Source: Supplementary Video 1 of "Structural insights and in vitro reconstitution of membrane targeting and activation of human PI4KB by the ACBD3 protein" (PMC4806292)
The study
The authors examine how PI4KB, a soluble kinase, and the glutamine-rich Q domain of ACBD3 interact, using structural work, purified proteins with model membranes, and live COS-7 cells.

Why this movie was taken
It is the wild-type Q domain version of a rapamycin-inducible experiment; a companion movie uses a point-mutant Q domain. Rapamycin links FRB and FKBP12 tags. Live transfected COS-7 cells, confocal microscope, 63x objective. Three grey-scale panels show the same field: left, AKAP1-FRB-CFP (cyan label), anchored on the outer mitochondrial membrane by an AKAP1 targeting signal; middle, wild-type Q domain-FKBP-mRFP (red label); right, GFP-PI4KB (green label), the tagged kinase. The printed clock (min:s) runs from 00:00 to 05:15, with 22 frames, so about 15 s apart if evenly spaced. Rapamycin is added at 1 min 15 s; "+Rapamycin" is printed on frames after addition. No scale bar is given.

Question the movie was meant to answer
Does the distribution of each of the three tagged proteins change after rapamycin, and if so, when and where?

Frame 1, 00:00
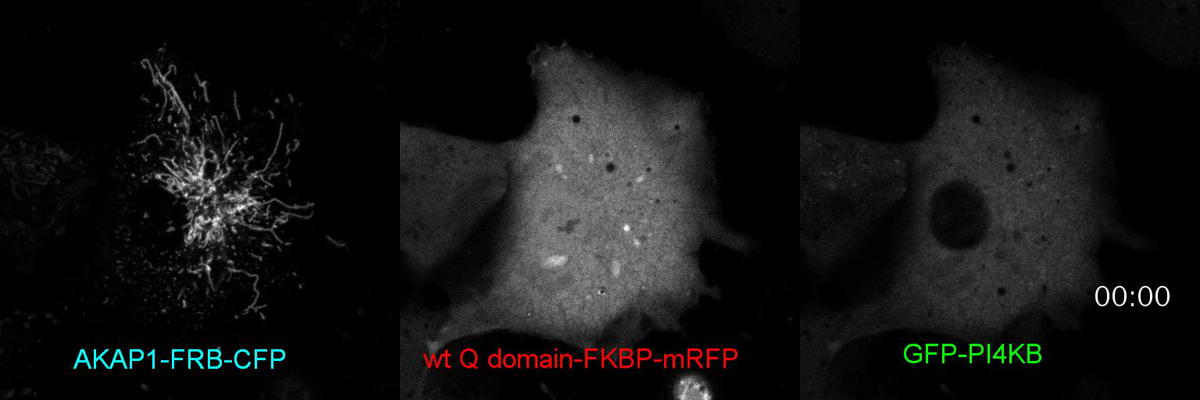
PI4KB makes the lipid PI4P, chiefly at the Golgi, but it is a soluble kinase and needs partners to reach a membrane. One proposed partner is ACBD3, a Golgi-resident adaptor whose Q domain can contact the kinase. This experiment moves that question to mitochondria, away from the Golgi: rapamycin should bridge FKBP on the Q domain to FRB on the outer mitochondrial membrane. GFP-PI4KB carries neither tag, so it should follow only if it associates with the Q domain, directly or within a complex.

Before the drug, anchor and partners occupy separate compartments. AKAP1-FRB-CFP marks tubular mitochondria, crowded beside the nucleus and extending outward, plus shorter fragments. The Q domain fills cytosol and nucleus alike, leaving a dark patch that is probably a nucleolus; the fusion is probably small enough to diffuse through nuclear pores. Its few bright bodies do not form a mitochondrial network and may be aggregates or lysosomal mRFP. GFP-PI4KB is mostly diffuse in the cytosol and excluded from the oval nucleus. A faint kinase-rich patch beside the nucleus, and a clearer cluster beside the neighbouring cell's nucleus, are probably Golgi; most kinase stays soluble, perhaps because overexpression exceeds the Golgi binding sites. Any complexes already formed in the cytosol would be invisible here, since both pools are diffuse.

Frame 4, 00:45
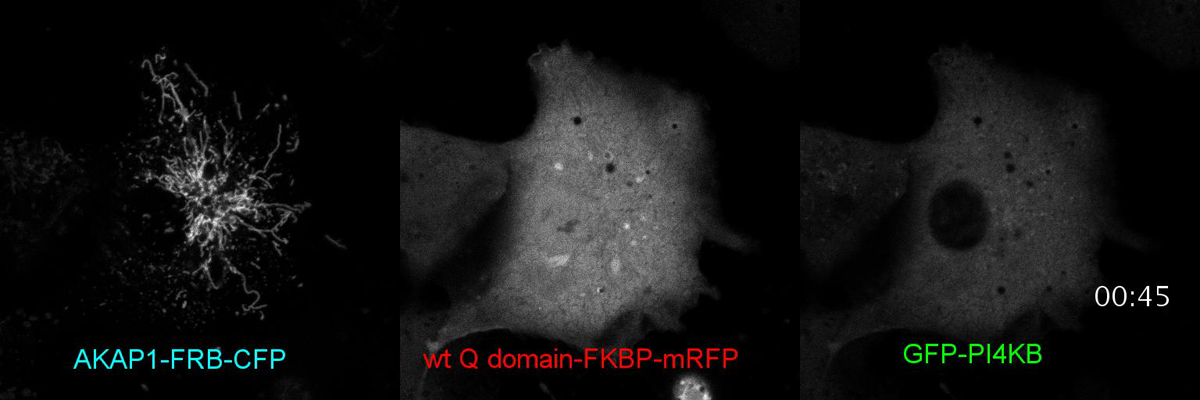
Without rapamycin, the Q domain and kinase still show no detectable attraction to mitochondria. Over 45 s, the Q domain stays spread through cytosol and nucleus, and GFP-PI4KB stays cytosolic and shut out of the nucleus, with neither tracing the AKAP1-marked tubules. The Q domain is in fact slightly weaker where tubules lie, as expected for a soluble protein kept out of organelles. The FRB and FKBP tags therefore produce no visible recruitment without their bridge, which makes this a useful baseline. GFP-PI4KB loses only about 2% of its signal and AKAP1 about 3%, so bleaching is slow under these conditions.

The mitochondria themselves are active: peripheral tubules bend, slide and change their contacts with neighbours, while the dense mass beside the nucleus keeps its overall form. In other cells, motors on microtubules drive such movement; in one optical section, apparent joining or breaking could also be tubules crossing or leaving focus. Later recruitment must therefore be judged against the mitochondrial pattern at the same moment. The Q domain's bright bodies mostly persist, though the brightest one fades, perhaps by leaving the focal plane.

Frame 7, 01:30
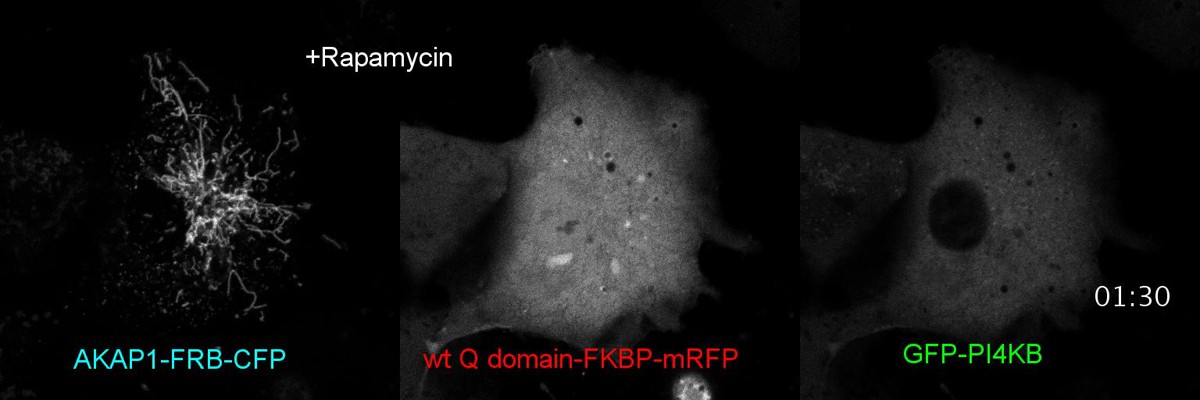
Fifteen seconds after rapamycin, no detectable bridge has formed yet. The Q domain still fills cytosol and nucleus, and GFP-PI4KB remains cytosolic and outside the nucleus; neither outlines the AKAP1-marked tubules, which keep shifting as before. The faint GFP-PI4KB puncta in the dimmer neighbouring cell were there before the drug, so they are not a response to it.

Soluble proteins of this size typically cross a cell within seconds to tens of seconds, so diffusion alone probably does not explain the delay. More likely, rapamycin is still mixing through the medium, crossing the plasma membrane and binding FKBP, and too few FKBP-rapamycin-FRB complexes have built up to stand out against the large soluble pool. A small early recruitment could be hidden in that background. If capture proceeds, the nuclear Q domain should also fall, because that pool would have to leave through the pores to reach the mitochondria.

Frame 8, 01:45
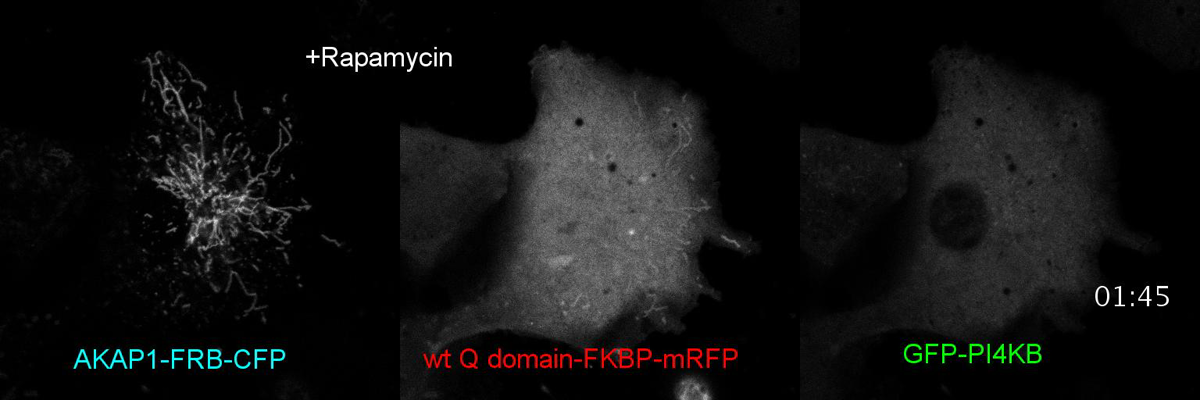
Rapamycin has begun tethering the Q domain to mitochondria, within 30 s of its addition. Thin Q-domain threads now stand out near the cell margin and in a thin protrusion, along tubules marked by AKAP1. Several of these tubules were already in the AKAP1 signal at 01:30 without any Q-domain outline, so a focus shift alone is an unlikely explanation.

Capture is still partial: the Q domain remains abundant in cytosol and nucleus, and the dense mitochondrial mass beside the nucleus is not yet outlined. The margin may come first because the cell is thin there, leaving less soluble background to hide bound protein. Sparse mitochondria also share the incoming complexes among fewer FRB sites, and rapamycin may reach the edge slightly sooner.

GFP-PI4KB shows no clear matching threads. All three proteins dim together over the thick part of the cell in this frame, which points to a brief focus shift rather than any loss of kinase. The absence of threads does not yet argue against association, since a small bound fraction could be lost in the diffuse pool.

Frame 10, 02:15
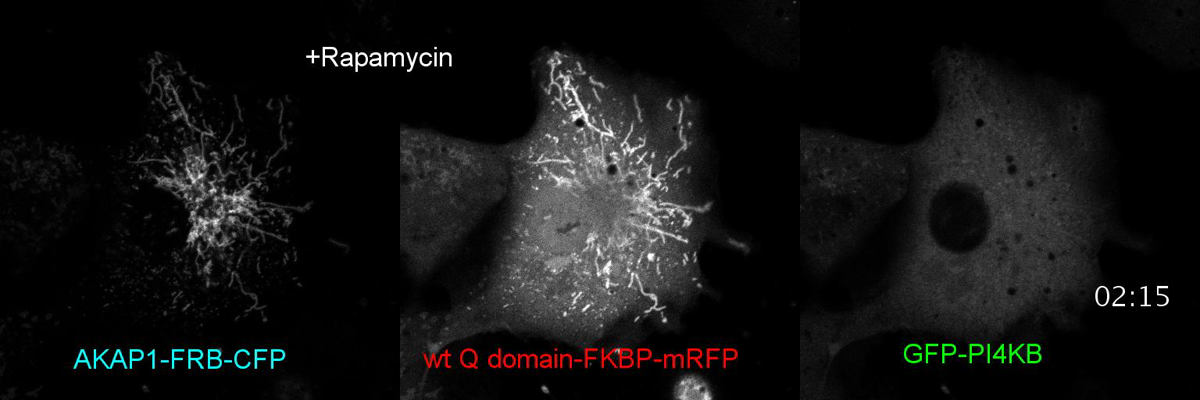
Rapamycin bridges are now forming rapidly, and the Q domain is accumulating on mitochondria from the cell's edge inward. By 02:00 it brightly coats most peripheral AKAP1-marked tubules and fragments; by 02:15 the coating reaches the outer part of the dense mass beside the nucleus, whose core remains largely unlabelled. AKAP1 shows that core is rich in anchor, so cell thickness alone is a weaker explanation for the edge-first pattern. Probably rapamycin enters from the margin, and outer FRB sites trap complexes before they diffuse inward.

The soluble pool is draining unevenly: the peripheral cytosol has dimmed, leaving the nucleus as a brighter disc. Nuclear Q domain probably lags because it must exit through pores. The larger bright Q-domain bodies fade as well, which suggests they exchange protein with the soluble pool and are not stable lysosomal mRFP. The dimmer neighbouring cell also shows a mottled Q-domain pattern matching its faint AKAP1 network.

GFP-PI4KB remains mainly cytosolic, but its first recruitment is now just detectable. From 02:00 a very faint kinase signal matches the outer AKAP1 tubules, which are already coated with Q domain; by 02:15 barely visible threads appear toward the upper margin. The core shows almost none yet, so the kinase seems to follow the Q domain's inward order.

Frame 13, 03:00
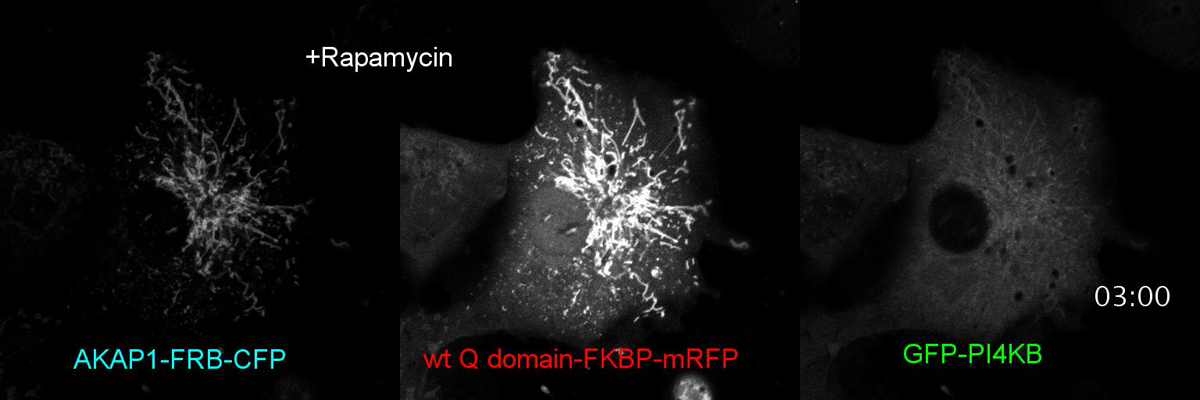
GFP-PI4KB is now clearly joining the Q domain on mitochondria, although it carries no rapamycin-binding tag. Its threads become distinct toward the upper margin at 02:30 and by 03:00 radiate through the cytoplasm beside the nucleus along AKAP1-marked tubules. CFP spillover should have shown them before the drug, and AKAP1 dims as they brighten. In the companion movie a similarly heavy coat of mutant Q domain brings only a weak kinase outline, so mRFP spillover cannot explain most of the signal. The Q domain is therefore probably carrying PI4KB, directly or within a complex.

Compared region by region, the kinase reaches half its final contrast roughly 20 s after the Q domain. Free Q domain may be captured first, with kinase binding later, or early co-capture may be partly hidden by soluble kinase.

Q-domain capture has meanwhile closed inward, leaving only a small dim centre, and its cytosolic pool has fallen faster than its nuclear one. AKAP1 dims by about a quarter in the core only as the coat arrives there, having dimmed earlier at the coated edge. Bleaching would not follow the coat; energy transfer from CFP to nearby mRFP is the likelier cause.

At the outer margin a fine, straight tubule begins to grow inward from a mitochondrial cluster at 02:45.

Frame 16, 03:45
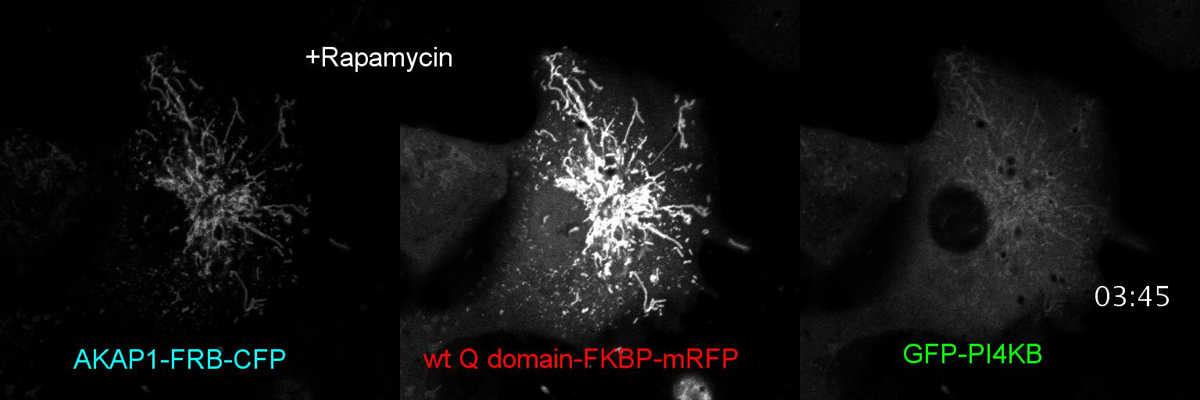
Q-domain capture is nearly complete, and PI4KB recruitment has risen to its own ceiling. The last gaps in the mitochondrial mass beside the nucleus have largely filled with Q domain. Its cytosolic pool stopped falling at about 03:30, at half the starting level, while the nuclear pool is still dropping, which fits slower supply from the nucleus through pores. The coat in the core is close to display saturation, but the less bright peripheral tubules have also stopped gaining.

GFP-PI4KB follows the same tubules more distinctly than at 03:00, including long ones at the upper and outer margins, and its contrast levels off from about 03:30. Its cytosolic signal has dropped by roughly 15%, much more than bleaching took before the drug, which supports transfer to mitochondria. Most kinase nevertheless remains soluble, perhaps because it outnumbers the available Q domain or binds it reversibly; with purified proteins the ACBD3–PI4KB dissociation constant is about 300 nM (PMC6345845).

The neighbouring cell, with little AKAP1 anchor, keeps its Q domain mostly diffuse, which suggests that FRB sites limit capture there. In the main cell the fine tubule at the outer margin has lengthened to about three quarters of a nuclear diameter, its free tip reaching toward the interior. Kinesin pulls out such tubules in other cells (PMC7478960).

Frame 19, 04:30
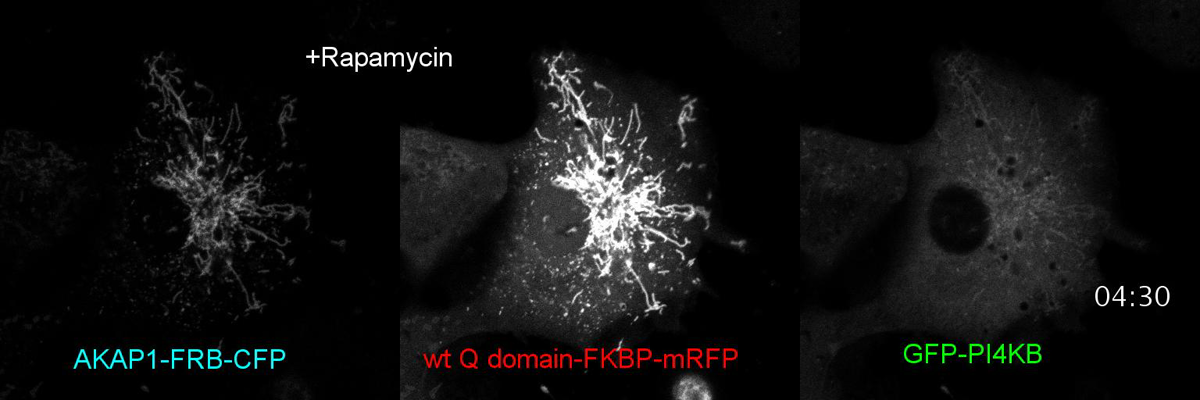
The system is at a plateau: rapamycin bridges hold the Q domain on mitochondria, and PI4KB stays there with it while a large soluble kinase pool remains. The Q-domain coat gains little visible area, though its saturated core could hide further loading. GFP-PI4KB still traces radial and upper-margin tubules, with no gain in contrast over 45 s. Recruitment may have reached a balance between binding and release, or the available Q-domain sites may be largely occupied; these frames cannot separate the two. The nuclear Q domain is the one pool still moving: it falls by a further tenth or so while the cytosol holds steady, bringing the nucleus-to-cytosol ratio back to about its pre-drug value. It is probably catching up through the pores rather than being retained.

The coated mitochondria keep remodelling. The fine tubule that had grown inward from the outer-margin cluster shortens to about half from its inner end by 04:00 and is gone by 04:15, in both the AKAP1 and Q-domain signals. It probably retracted, although leaving focus is possible. Nearby, a forked tubule appears as two separate strands by 04:30. Q domain follows these shape changes, as expected for protein held on the outer membrane.

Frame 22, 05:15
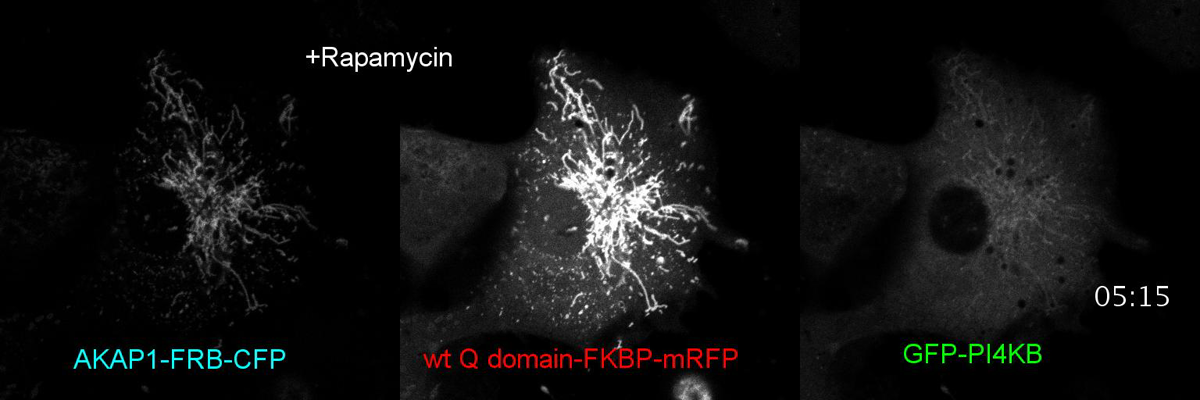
The system has reached a near-steady state: the Q domain remains bridged to mitochondria, holding a fraction of PI4KB there while much kinase stays soluble. Over these 45 s the Q-domain coat does not clearly change, and GFP-PI4KB keeps tracing the radial tubules without a gain. Nuclear Q domain slips a little further and ends close to the cytosolic level, each about half of where it began, so the leftover is a shared soluble pool rather than a trapped nuclear one; filled FRB sites could explain it. AKAP1 has dimmed since the start but never changed compartment, so the two partners moved to the anchor. Kinase capture that follows the Q domain supports an association in living cells. In the companion movie the mutant Q domain reaches mitochondria too, but most kinase stays in the cytosol and a Golgi-like cluster, so capture depends on the contact the mutation weakens. Whether PI4KB makes PI4P on mitochondria cannot be seen here.

Loaded mitochondria still remodel. The two strands of the former fork are still apart at 04:45; by 05:00 their outer tips lie against each other again, by contact or perhaps rejoining. By 05:15 the inner end of one meets a tubule from the central mass, as contact or possibly fusion.

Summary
PI4KB is a soluble kinase that needs protein partners to reach membranes. Here rapamycin bridges the FKBP-tagged Q domain of ACBD3 to FRB on the outer mitochondrial membrane, and the untagged kinase can follow only by association. Before the drug (00:00–01:15), the Q domain filled cytosol and nucleus, PI4KB was cytosolic with a faint, probably Golgi patch, and neither traced mitochondria. Nothing had changed by 01:30. By 01:45 the Q domain outlined peripheral tubules. Capture then spread inward, reaching the outer part of the mitochondrial mass beside the nucleus by 02:15 and nearly all of it by 03:00, while the soluble pools drained. PI4KB became barely detectable on outer tubules at 02:00–02:15, was distinct by 02:30–03:00 and levelled off at about 03:30, though much kinase stayed soluble. The system then held a plateau, probably because binding balanced release or Q-domain sites were filled; only nuclear Q domain kept falling, until it matched the cytosol. Mitochondria kept moving throughout without obvious collapse of the network.

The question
The movie answers the question clearly for all three distributions. AKAP1 stays on mitochondria throughout; it dims mainly where and when the Q domain arrives. The Q domain moves from cytosol and nucleus to mitochondria, unchanged at 01:30, first visible at 01:45, extensive by 02:15 and nearly complete by about 03:30. PI4KB moves partly from cytosol to the same tubules, undetected at 01:45, very faint at 02:00–02:15, clear by 03:00, at its ceiling by about 03:30 and retained at 05:15. Its exact onset is less certain against the soluble background. In the companion movie, mutant Q domain coats mitochondria but brings only a weak kinase outline, so recruitment depends on the contact the mutation disturbs. Neither movie alone separates direct binding from a larger complex.

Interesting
First, the Q domain coats peripheral mitochondria before the anchor-rich core, and PI4KB follows in the same order. Outer FRB sites may trap incoming complexes, or rapamycin may act sooner at the edge. The mutant Q domain shows the same edge-first order, so it does not need kinase binding. The cause is uncertain; varying anchor level or photo-uncaging rapamycin centrally would test it.

Second, kinase capture trails the Q domain by roughly 20 s in each region and stays incomplete. Free Q domain may load first, or the kinase may be in excess or bind reversibly. The incompleteness is well supported; the lag is close to the 15 s frame interval and may partly reflect detection against background. Faster imaging at different expression ratios, and FRAP of kinase on mitochondria, would help.

Third, AKAP1-CFP loses about a quarter of its mitochondrial signal in step with the coat, first at the edge and then in the core, after barely changing before the drug. The mutant movie shows similar dimming, so kinase is not required. Energy transfer from CFP to mRFP held close by the bridge is the likeliest reading, rather than bleaching; bleaching the mRFP on coated mitochondria should restore CFP if so.

